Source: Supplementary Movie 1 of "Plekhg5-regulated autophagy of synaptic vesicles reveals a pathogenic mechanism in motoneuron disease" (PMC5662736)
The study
The authors study Plekhg5, a guanine exchange factor found mainly in the nervous system, using mice that lack it and spinal motoneurons cultured from mouse embryos. They ask what it does in motoneurons, including in autophagy.

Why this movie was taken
It is the wild-type control of a pair; the other movie shows Plekhg5-deficient motoneurons. Motoneurons from embryonic (E12.5) mice were transduced with a lentivirus expressing LC3 tagged with both RFP and GFP, and imaged at day 7 in culture. LC3 marks autophagosomes; the GFP signal is quenched once they fuse with lysosomes. GFP-LC3 structures along axons were monitored for 20 min. Single panel, 600 by 600 pixels, 59 frames, greyscale; signal appears dark on a light background (apparently inverted contrast). No clock, scale bar or label is visible in the supplied frames, and the frame interval and the direction of the cell body are not given. The last frame is largely black, apparently a file or recording fault, not biology.

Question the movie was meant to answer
Do GFP-LC3 structures move along the axon of a wild-type motoneuron, and if so how many, in which direction and how steadily?

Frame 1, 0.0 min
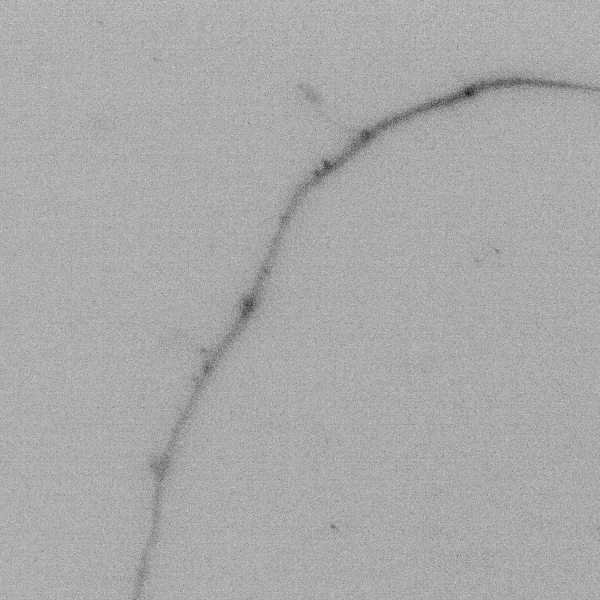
A cultured wild-type motoneuron has extended this axon across the dish, and its tagged LC3 reports on autophagy along the shaft. Soluble LC3 fills the axoplasm, whereas lipid-conjugated LC3 sits on autophagosome membranes and concentrates the signal into spots. In other neurons, autophagosomes form mostly in the distal axon, engulf worn proteins and organelles, and ride dynein along microtubules toward the cell body, fusing with lysosomes and acidifying on the way. Because acid quenches GFP, GFP-LC3 should favour autophagosomes that are not yet acidified. The movie asks how many such structures this axon carries and how they move, as a baseline for neurons lacking Plekhg5.

At the start, the axon holds a continuous diffuse pool of GFP-LC3 with roughly half a dozen denser foci along it: a compact one on the far side of the bend, a small group near the bend, a larger one midway down the straighter stretch and fainter ones beyond. The compact foci are probably autophagosomes. The broader ones, some at small side projections, could instead be varicosities or branch points where more cytosol collects, or clumps of overexpressed LC3. A single frame cannot separate these, and without the soma's position, any movement cannot yet be called retrograde or anterograde.

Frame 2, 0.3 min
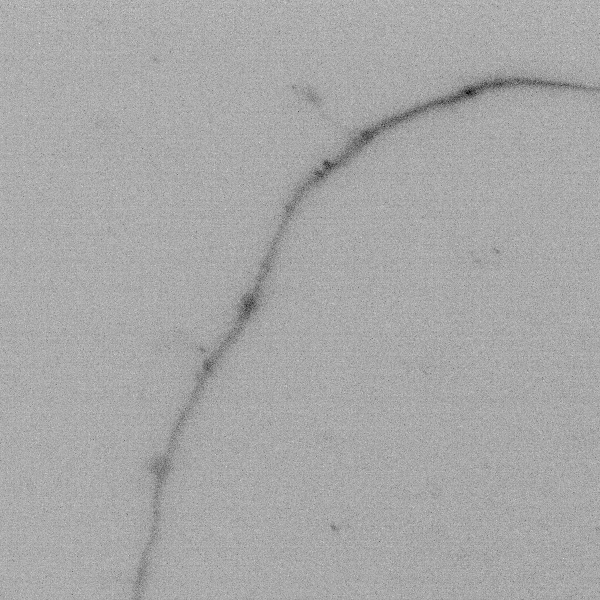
The larger GFP-LC3 accumulations stay put over this first interval: the compact focus beyond the bend, the pair near it, the large one midway and the broad one farther along all keep their places. About twenty seconds is short, so they could be paused autophagosomes, organelles held in a varicosity, or static clumps of LC3.

One faint focus just past the bend, on the straighter stretch, may be moving. It now sits slightly closer to the bend, while its neighbours have not shifted, so the whole axon has not simply drifted. If it is one autophagosome, a microtubule motor is probably carrying it, but it is barely above the diffuse LC3 pool and a single step could be a chance fluctuation. Continued travel the same way would support transport. The focus beyond the midway accumulation looks more compact, but a small focus change could explain that.

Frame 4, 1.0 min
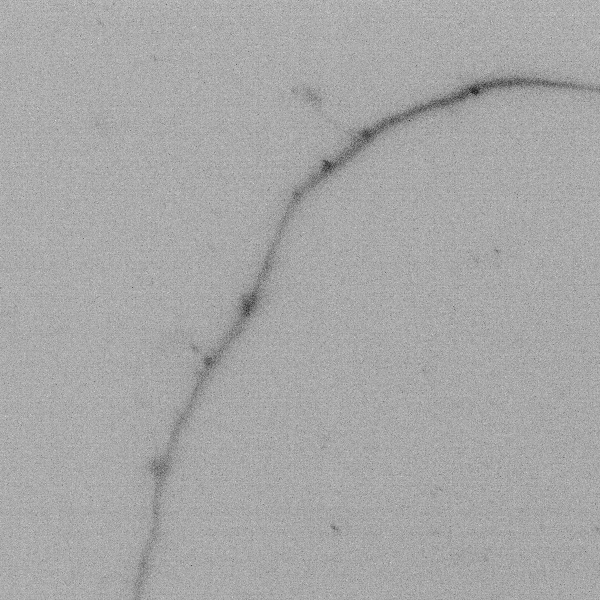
At least two GFP-LC3 structures now appear to be moving along the axon in short steps, both toward the far side of the bend. The faint focus tracked earlier advanced again, up to the bend, within the first twenty seconds and then held there. This strengthens the case for stop-and-go motor transport over chance fluctuation. The pair near the bend closed into one dense spot as its trailing member drew up to the other, which barely moved. The two could be autophagosomes docking or fusing, or simply overlapping below the resolution limit.

The compact focus beyond the bend crept slightly the same way, while the midway and broad accumulations stayed put, arguing against drift of the whole axon. A shared direction fits one dominant motor on uniformly oriented axonal microtubules, probably dynein, but without the soma's position this is a guess.

A faint spot on the side projection sits farther out from the shaft, so LC3 material may also move there, or the thin process may have shifted.

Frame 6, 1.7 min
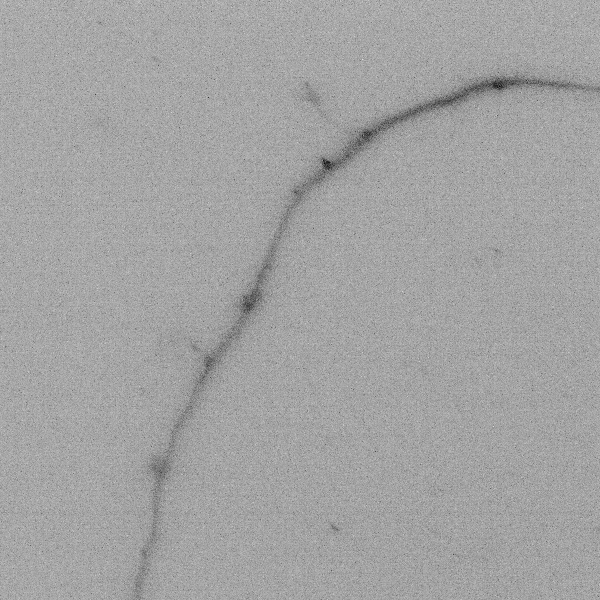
The compact GFP-LC3 structure beyond the bend has now clearly travelled, making it the best candidate so far for a motor-driven autophagosome. It slid away from the bend by about half the distance between its two nearest neighbours toward the bend, a bigger step than its earlier creep, and stayed compact. Those neighbours and the midway and broad accumulations kept their places, so cargo moved through a stationary axon. The low-then-high pace fits a pause followed by a run, though one blank frame hides how the run began, and its position relative to the soma is still unknown, so dynein remains a guess.

The structure that formed when the pair closed up near the bend has stayed single and slightly denser, now at the edge of the shaft. That keeps docking or fusion possible without proving it. The faint focus that reached the bend is still paused there.

A faint spot in the thin stretch beyond the broad accumulation is probably moving too. It was already barely visible near the edge of view at the start, and has since advanced toward the broad accumulation by about a fifth of the way, in the shared direction. It is close to the diffuse LC3 level, so it is a likely autophagosome rather than a certain one.

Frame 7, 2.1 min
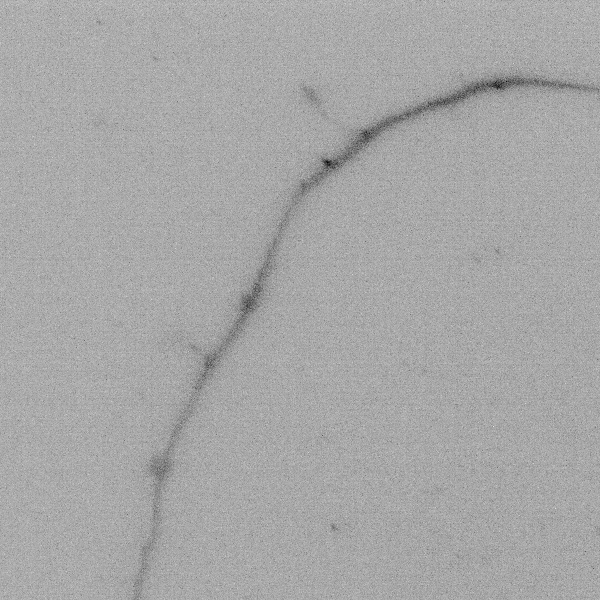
The faint GFP-LC3 focus paused at the bend has probably resumed its journey, consistent with motor-driven cargo that alternates short runs with pauses. It has shifted about a quarter of the way toward the dense spot next along the axon, in the same direction as its earlier steps, while that spot and the midway accumulation kept their places. It remains close to the level of the diffuse LC3 pool, so its identity as one autophagosome is still provisional.

The compact structure beyond the bend has stopped after its run. Its pause while fainter cargo moves suggests that each cargo is controlled individually, perhaps by its own motors and adaptors or by local obstacles.

The dense spot near the bend is still single, which neither confirms nor excludes fusion. The faint spot in the thin stretch has crept a little farther toward the broad accumulation. The step is small and the spot faint, but it continues the same slow advance, which favours a transported autophagosome over a fluctuation. The broad accumulation remains anchored, more like a varicosity or clump than moving cargo.

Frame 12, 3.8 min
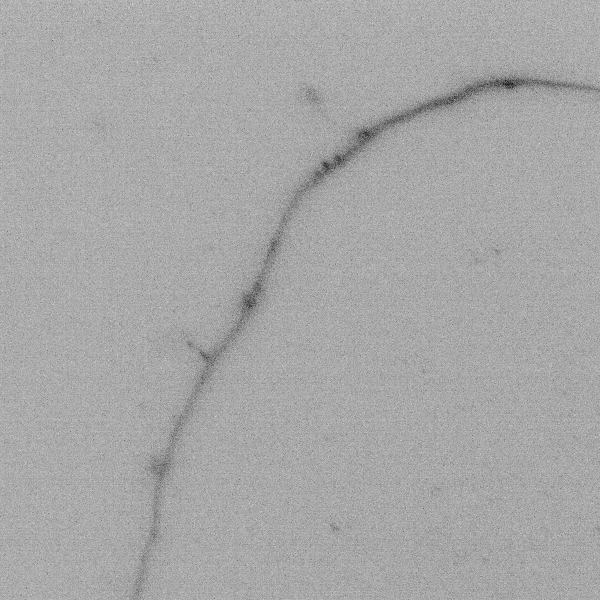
The two GFP-LC3 structures that closed up near the bend have come apart again, so the fusion suggested earlier is now unlikely. Brief docking, or two autophagosomes overlapping below the resolution limit, fits better. The dense spot first elongated, then resolved into two within about a minute: one member stayed put while the other moved slightly along the shaft toward the far side. The faint focus that had left the bend has probably advanced to just behind them, making a short row of three.

The compact structure beyond the bend, paused at first, made another small step away from it late in the interval. Faint cargo in the thin stretch kept creeping toward the broad accumulation. A further faint focus has probably left the midway accumulation: a weak spot shifts from its edge partway to the bend by about 3.1 min and then nearly stops. All these shifts share one direction while both accumulations stay anchored, supporting slow, interrupted transport with one dominant motor.

One focus behaves differently. The spot in the shaft at the base of the side projection has slid sideways out of the shaft and onto the projection's base from about 2.8 min. LC3-bearing cargo can therefore probably leave the main track, perhaps onto microtubules of a branch.

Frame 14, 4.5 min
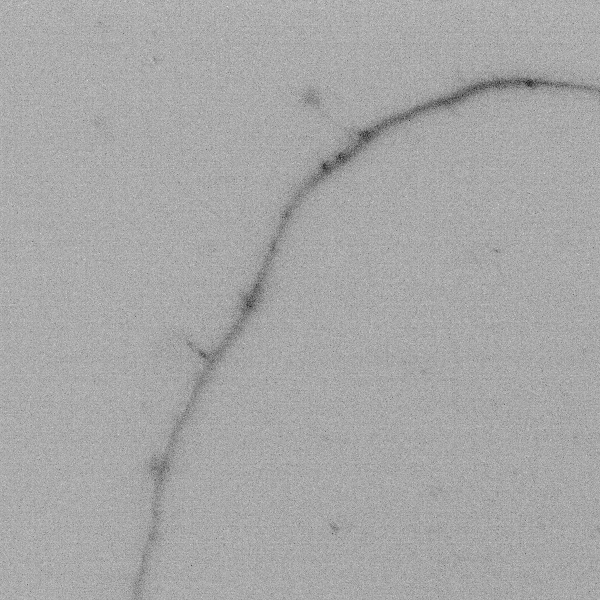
The compact GFP-LC3 structure beyond the bend is still being carried along the axon, away from the bend. It took one longer and one shorter step, together slightly longer than the gap between the two dense foci near the bend, and stayed compact while the anchored accumulations held their places. This uneven pace fits an autophagosome whose motor slows or stalls between runs.

The faint cargo that had come to rest between the midway accumulation and the bend has probably set off again. It has now run about half the remaining way to the bend, fast at first and then slower. Some LC3 signal remains at its resting place, so that site may hold a small fixed LC3 deposit or a second organelle. Either way, it adds to the shared direction of travel.

In the row of three, the trailing faint focus has disappeared into the dense one ahead, which stayed put, while the leading member barely moved. As the earlier pair showed, closeness alone does not prove fusion; overlap or fading is equally possible.

At the side projection, the focus that slid out of the shaft now sits clearly on the projection, leaving its old place in the shaft paler. The cargo in the thin stretch has paused.

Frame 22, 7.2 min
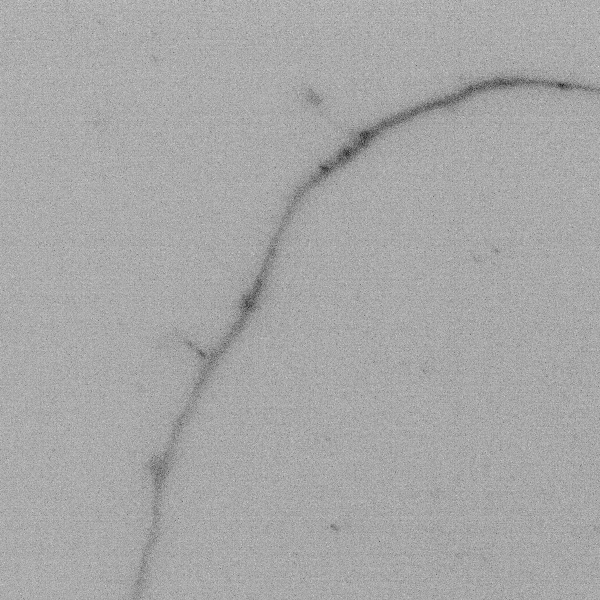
The compact GFP-LC3 structure beyond the bend keeps moving the same way in a stop-and-go rhythm, as expected if motors repeatedly engage and stall. It paused, made two main steps separated by slower creep, then held almost still for the last minute. It covered nearly twice the gap between the two foci near the bend, while the midway and broad accumulations stayed anchored.

The faint cargo on its way to the bend slowed at the apex at about 5.2 min and probably reached the row near 5.9 min. LC3 signal then appears between the two dense foci, and the leading one becomes denser and steps forward by 6.6 min. The simplest reading is that the newcomer passed the stationary trailing focus and caught up with the leader. The trailing focus first darkened, then weakened in place, so LC3 that had overlapped it may have moved on as well. Neither pattern suggests complete fusion at that site, though focus changes could mimic the density changes.

In the thin stretch, the paused faint cargo resumed at about 5.2 min and has nearly reached the broad accumulation. The focus on the side projection has held its place there.

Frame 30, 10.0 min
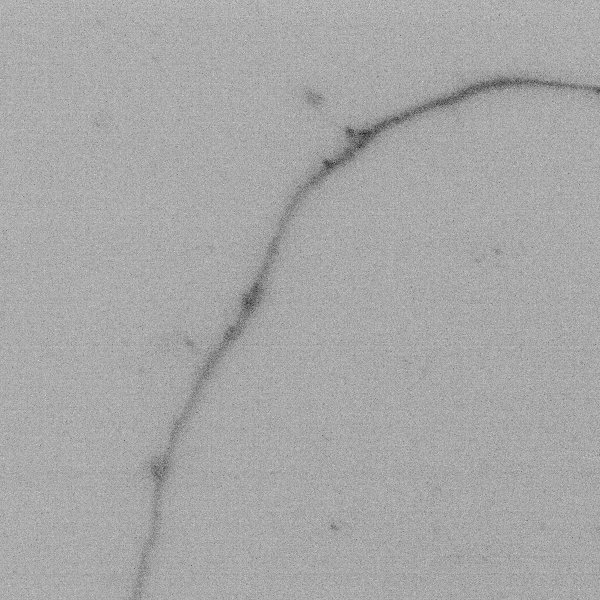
LC3-bearing cargo now returns from a thin side process to the axon shaft. The focus that had moved out of the shaft onto the projection beyond the midway accumulation, and held there for several minutes, slid back into the shaft between about 8.3 and 8.6 min and then took mostly shorter steps toward the midway accumulation. The projection paled as it left, supporting real cargo movement. It resumed the direction of the other moving structures, as if a motor on the main axonal microtubules had picked it up again. The projection acted as a holding place for this cargo rather than as its visible source. A fainter spot remains farther out.

Near the bend, the formerly leading focus drew up to the focus at the base of a second thin process, which has been anchored there since the start. Signal then moved sideways out of the shaft onto that base. It may be entering the process or sitting in a small bulge; either way, the two did not fuse completely. The long-stationary trailing focus starts to edge forward from about 9.7 min.

The faint cargo in the thin stretch has merged with the near side of the broad accumulation, so it may have stopped there. The compact structure stepped farthest around 8.3–8.6 min and is now leaving view.

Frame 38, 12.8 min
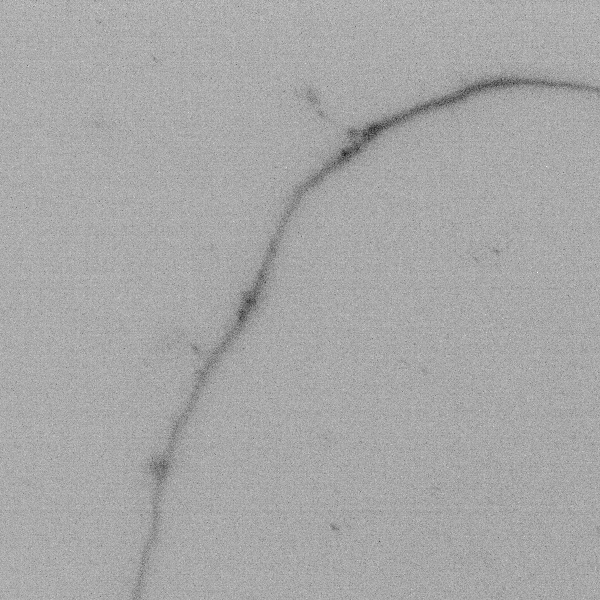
The axon's LC3-bearing cargo keeps its shared direction but stalls at particular places. The structure that came back from the side projection kept moving until about 10.7 min, then stopped against the midway accumulation and stayed a distinguishable focus there for about two minutes. The site may be a varicosity or organelle cluster that obstructs transport; contact alone shows neither fusion nor acidification. On the accumulation's other side, a faint focus has separated from about 12.1 min and moved a short way toward the bend, so cargo also leaves this site.

Near the bend, the trailing focus, anchored for the first half of the movie, is now on the move. It advanced mainly in two short bouts, around 10.3–11.0 and 11.7–12.4 min, closing on the leader, which edged forward more slowly. Its long wait followed by movement argues against an inert LC3 clump and fits an autophagosome that re-engaged its motor.

The focus at the base of the thin process paled as the adjacent shaft focus darkened by 11.0 min, but LC3 remains at the base through the rest of the interval. At most part of it re-entered the shaft; overlap or focus could explain the change. The compact structure has left view, and the broad accumulation remains anchored, perhaps slightly denser.

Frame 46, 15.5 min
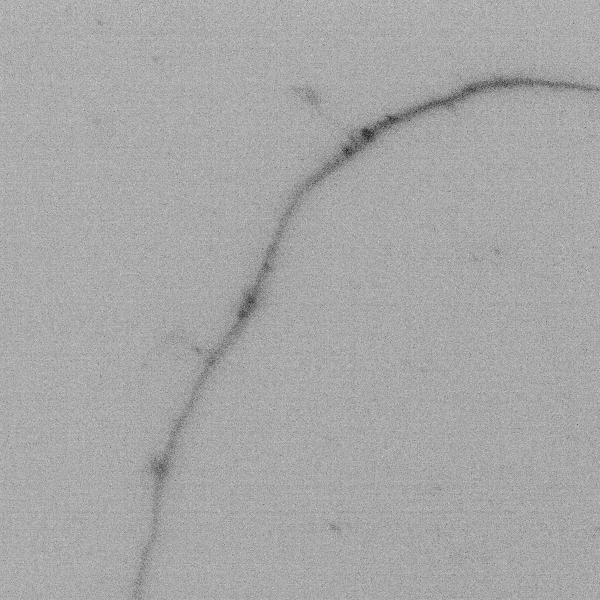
The crowded site near the bend has now released its leading LC3-bearing cargo. The leader separated by 13.8 min, ran forward along the shaft, then slowed and almost stopped by 14.5 min, leaving a dense focus at its former place. The apparent leader therefore probably contained at least two overlapping autophagosomes, again showing that close contact here is not stable fusion. The trailing focus barely moved, so the site still holds some cargo while others leave, as expected if each engages its motors independently.

The focus at the base of the thin process remained until about 14.1 min, then paled as the adjacent shaft focus darkened, so its LC3 may be entering the shaft now.

The faint cargo that emerged from the still-anchored midway accumulation waited just ahead of it for most of the interval and has begun to step forward at the end. The nearby side projection's remaining spot has paled and shifted slightly toward the shaft, possibly a second return by that route.

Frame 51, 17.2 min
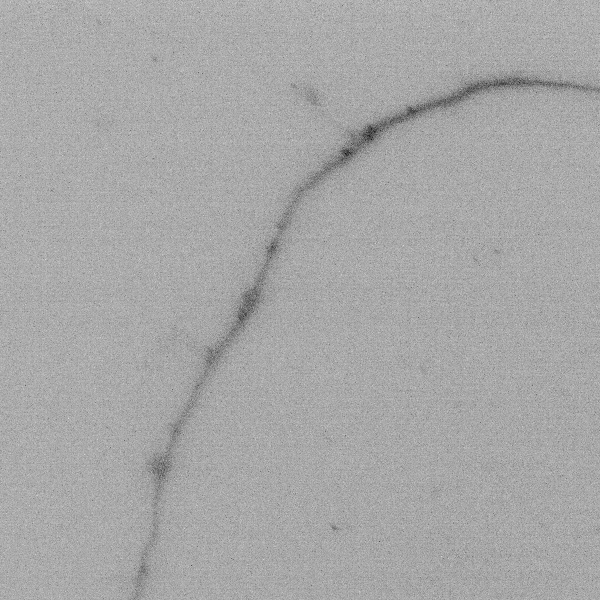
The midway accumulation is acting as a stopover, because LC3-bearing cargo is leaving it rather than only stalling there. The faint focus ahead of it moved toward the bend in two shortening steps by 16.2 min, then paused about where an earlier faint cargo had waited. A second faint focus pulled out of the accumulation at about 15.9–16.2 min and followed. By 17.2 min it is no longer distinct, while another faint spot lies ahead of the paused position, so the second may have caught up as the first moved on. The accumulation itself looks more diffuse, perhaps because compact autophagosomes have left.

The side projection's second transfer now looks real: its remaining spot slid to the shaft between 15.9 and 16.6 min, then held at the junction, where cargo may have to switch microtubule tracks.

Beyond the bend, the released leader crept forward, taking its largest step last, while the trailing focus stayed put. A faint focus came in from the edge of view in the thin stretch at 16.2–16.9 min and then stopped, newly arriving cargo. All clear movement along the shaft still shares one direction.

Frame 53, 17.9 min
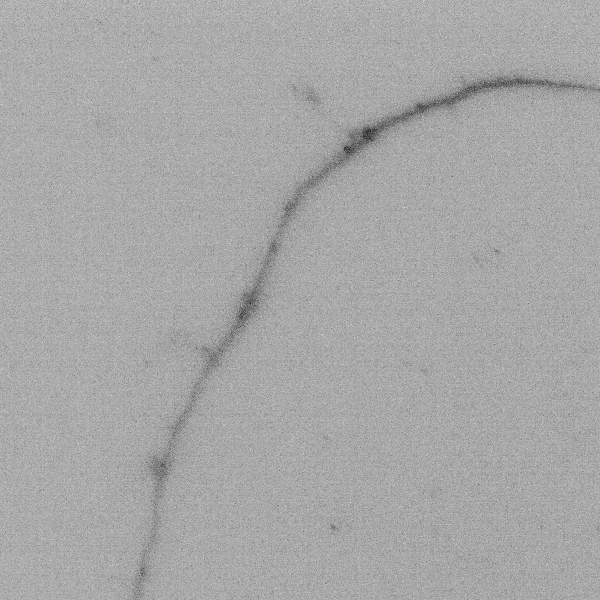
The faint cargo that had passed the paused focus on the straighter stretch is now moving on alone, so LC3 structures using the same stretch of axon still start and stop independently. It barely shifted until 17.6 min, then took one clear step to the start of the bend by 17.9 min. The focus behind it held its place but paled; it may be losing focus, or part of its LC3 may have left with the moving spot.

Beyond the bend, the released leader repeated its rhythm, creeping at first and then stepping farther. Both steps point the same way, extending the one-direction pattern. The dense focus at the crowded site stayed put, while the trailing one edged toward the side of the shaft with almost no forward progress, perhaps shifting around an obstacle. Some LC3 remains at the base of the thin process.

The second arrival from the side projection is still held at the junction, and the newly arrived focus in the thin stretch is still paused.

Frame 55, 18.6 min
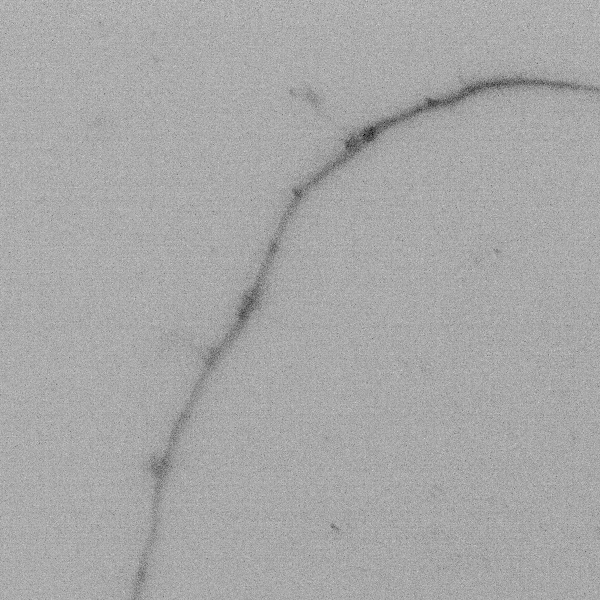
The two cargoes that left their stopping places keep advancing, but with different rhythms, so the axon's LC3 traffic still looks controlled one organelle at a time. The faint structure entering the bend took one clear step by 18.3 min, then halted at its apex as a compact focus. Cargo slowed around here early in the movie too, so the curve may be a weak obstacle, perhaps where microtubules end or cross; that is a guess. The released leader beyond the bend moved in two steps, the second a little shorter, without stopping. Both went the same way as before.

At the crowded site, the dense focus stayed put while the trailing one, still until 18.3 min, shifted slightly forward and now blends with the LC3 at the base of the thin process. Overlap explains this as well as docking. The paused focus on the straighter stretch is distinct again in the same place, so its earlier paling was probably a focus change, not departing LC3. The second arrival is still held at the side-projection junction.

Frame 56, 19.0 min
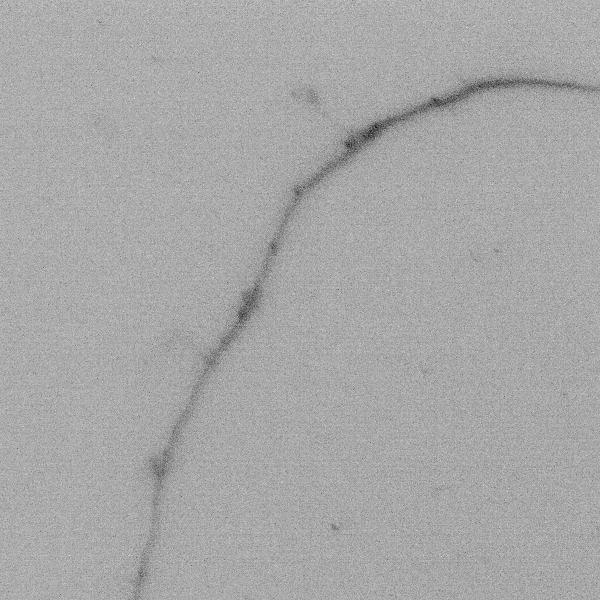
The crowded site near the bend may be starting to release another LC3-bearing cargo. Its dense focus, which had held still, has stretched forward along the shaft while LC3 signal remains at its former place. This resembles the elongation seen before earlier foci there came apart, so one of two overlapping autophagosomes may be pulling ahead as its motor engages. A single short shift with no visible gap cannot prove separation. The trailing focus now sits at the base of the thin process as one blurred spot, so whether it overlaps, docks with or has joined the LC3 already there is unresolved.

The released leader has kept moving the same way, but by a shorter step. The compact focus at the bend's apex is still halted, as is the one behind it, supporting independent pausing. At the side-projection junction, the second arrival looks more diffuse while a faint spot has appeared in the shaft just ahead, toward the midway accumulation. Cargo has therefore probably begun to leave the junction, though one faint spot is weak evidence.

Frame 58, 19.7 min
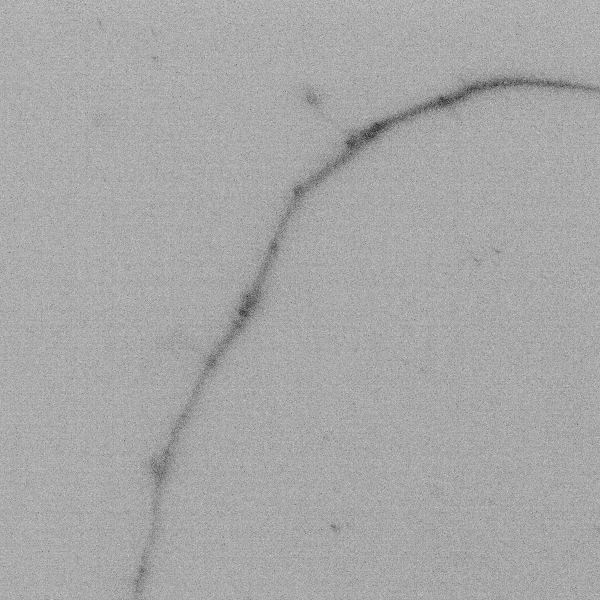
LC3-bearing cargo that left the side-projection junction continues along the shaft. The faint spot that appeared ahead of the junction took two similar steps and has nearly reached the midway accumulation by 19.7 min, the same route taken by the focus that returned from the projection earlier. Some LC3 remains at the junction, so either the second arrival left part of its signal behind or another organelle emerged. Three consistent positions make transport likely, though the spot is faint.

Beyond the bend, the released leader creeps forward in two small, similar steps, so its motor seems engaged but slower than during its earlier runs. The stretched LC3 signal at the crowded site edges the same way without a gap opening, leaving the suspected release unproven. The foci at the bend's apex and behind it remain paused.

Clear movement along the shaft still shares one direction, with each cargo stopping and starting separately. That supports dynein-like transport, but without the soma's position it cannot be called retrograde.

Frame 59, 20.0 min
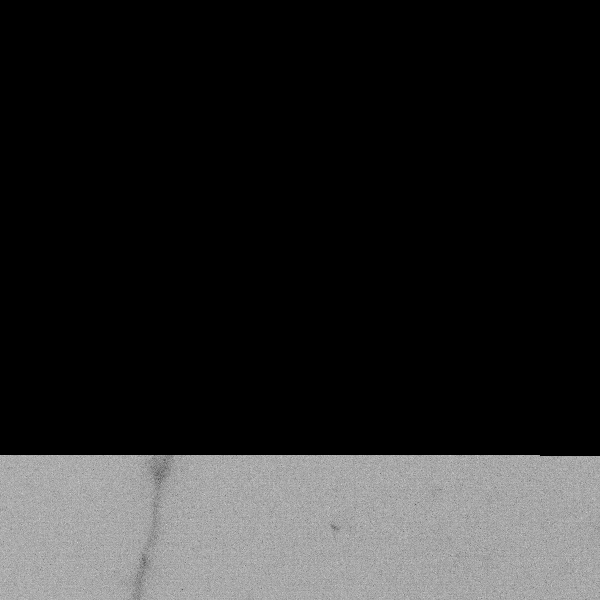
LC3-bearing cargo in the thin stretch has probably taken another short step along the axon, toward the broad accumulation. Its faint focus lies slightly farther along the shaft than at 19.7 min, while the broad accumulation and a speck off the axon keep their places, so drift is unlikely. This could be the focus seen there earlier resuming after its pause or a newer arrival, and one step of a faint spot remains provisional. The rest of the axon is lost to a recording fault, so the suspected release at the crowded site and the new cargo nearing the midway accumulation stay unresolved.

Over the whole movie, this wild-type axon carried several mobile GFP-LC3 structures, all clearly moving the same way along the shaft in individually timed runs and pauses. That fits autophagosome transport by a dominant motor, probably dynein, but only the soma's position could show it is retrograde.

